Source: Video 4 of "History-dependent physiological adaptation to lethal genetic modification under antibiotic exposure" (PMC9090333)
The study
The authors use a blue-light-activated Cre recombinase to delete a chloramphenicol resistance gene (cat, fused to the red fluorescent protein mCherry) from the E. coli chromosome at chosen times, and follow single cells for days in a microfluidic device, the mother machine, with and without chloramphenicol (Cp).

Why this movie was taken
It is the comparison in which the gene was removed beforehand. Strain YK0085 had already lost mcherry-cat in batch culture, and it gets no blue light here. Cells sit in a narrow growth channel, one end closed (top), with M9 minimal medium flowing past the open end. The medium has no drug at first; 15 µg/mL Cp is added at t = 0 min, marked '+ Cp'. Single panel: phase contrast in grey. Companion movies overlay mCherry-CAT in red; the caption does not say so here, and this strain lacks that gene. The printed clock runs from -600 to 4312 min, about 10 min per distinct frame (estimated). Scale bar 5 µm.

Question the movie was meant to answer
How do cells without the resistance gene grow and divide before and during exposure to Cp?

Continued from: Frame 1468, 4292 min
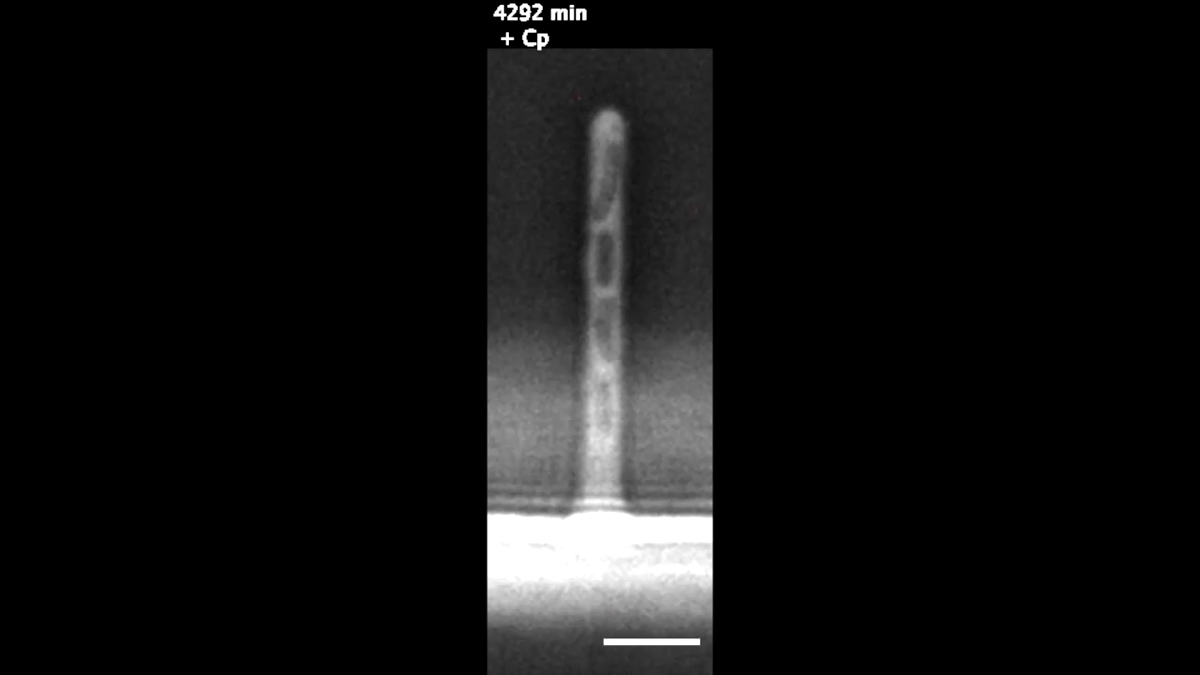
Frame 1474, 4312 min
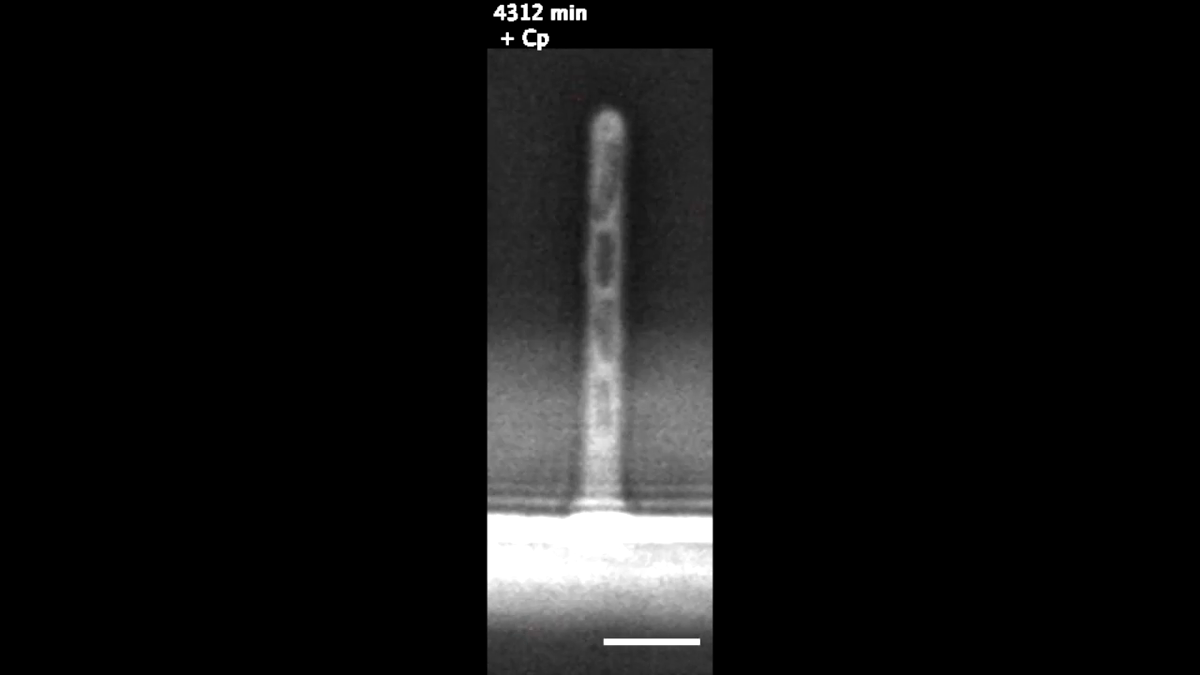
The four cells end the movie still growth-arrested, almost 72 h into chloramphenicol. Over these 20 min none divides, leaves or visibly lyses, and their junctions stay in place, whereas growth at the pre-drug rate would have lengthened the file by roughly 2.5 to 4 µm.

The outermost cell's outline, nearly lost at 4292 min, is traceable again, so that fading was probably optical and the cell is still physically there. The mother remains withdrawn from the closed end, and the small spot in the pale space beside her is distinct again; it could still be a cell remnant or an optical ring.

Over the whole movie, this lineage without cat grew and divided in plain M9 and slowed several-fold within the first hour of drug. Its inner cells last divided at about 60 to 70 min, then elongated ever more slowly for about a day and showed no recovery over three days. Sustained ribosome inhibition with no CAT to inactivate the drug explains this well. The mother, third and outermost cells paled one after another while the second stayed dense, so some cells are probably losing material. Because the drug was never removed, the movie cannot show which are dormant and which are dead.

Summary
*E. coli* without *cat* cannot acetylate chloramphenicol, so the drug can bind the 50S ribosomal subunit, block peptide-bond formation and starve growth of new protein. In drug-free M9 the lineage grew and divided. Separated rods lengthened from -600 to -580 min, and four or five cells became ten or eleven between about -370 and -270 min, a doubling time of 1 to 1.5 h. Cells left by drifting or being drawn out in groups as well as by being pushed; about half vanished between -260 and -250 min.

After drug addition at 0 min, growth stayed near its old pace for about 20 min and was several-fold slower by 40 to 60 min. A rod divided at 20 to 30 min, and the closed-end cell at about 60 to 70 min; no later division is visible in the inner file. The cells then elongated without dividing, with doubling times of roughly 4 to 5 h at first. One rod went from about 3 to 6 µm by 400 min, and the file pushed its outer members out one by one. From 790 min the same four cells remained; they lengthened about 4% from 900 to 1280 min and barely at all by 1952 min. From about 2450 min the mother, then the third cell, then the outermost paled. The dense bodies of the first two also shrank. None left or burst by 4312 min.

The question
Cells without the resistance gene proliferate without chloramphenicol, slow sharply within the first hour, stop dividing soon after and stay arrested for three days. The movie answers this clearly for this lineage: -600 to -60 min shows growth and division, 0 to 70 min the slowing and last divisions, 70 to about 1300 min fading elongation, and 900 to 4312 min the same four undivided cells.

One channel cannot show how typical this is. The drug was never removed, so viability is unknown here. In the companion washout movie, a growth-halted lineage that lost the gene under drug refilled its channel with short rods after the drug was removed, so arrest by itself need not mean death.

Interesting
1. Elongation outlasted division by about a day. The inner cells last divided at 60 to 70 min, yet the mother and her nearest sister roughly doubled in length by 1280 min. Incomplete ribosome inhibition or existing wall-building enzymes could sustain growth while new rounds of replication stop; chloramphenicol blocks replication initiation (PMC7818497). I am confident of the pattern, unsure of the cause. Nascent-protein and wall-precursor labelling with a DNA marker would test it.

2. Three of four cells deteriorated in turn. The mother withdrew about 1 µm from the closed end and paled from about 2450 to 2750 min, the third cell's body shrank from about 3.9 to 3.0 µm between 2550 and 3100 min, and the outermost faded from about 2900 to 3350 min. Lost dry mass or a leaking envelope is likely, though tilt and glare could contribute. In a companion movie of another drug-arrested strain, the closed-end cell abruptly lost its fluorescent ribosomal protein after about 63 to 66 h, so such cells can lose their contents. Quantitative phase imaging and propidium iodide would test this.

3. The second cell stayed dense and did not shrink. It was also the shortest of the four, which may be chance. If it keeps its mass, it would be the likeliest to regrow; drug washout with single-cell tracking would show whether density predicts recovery.

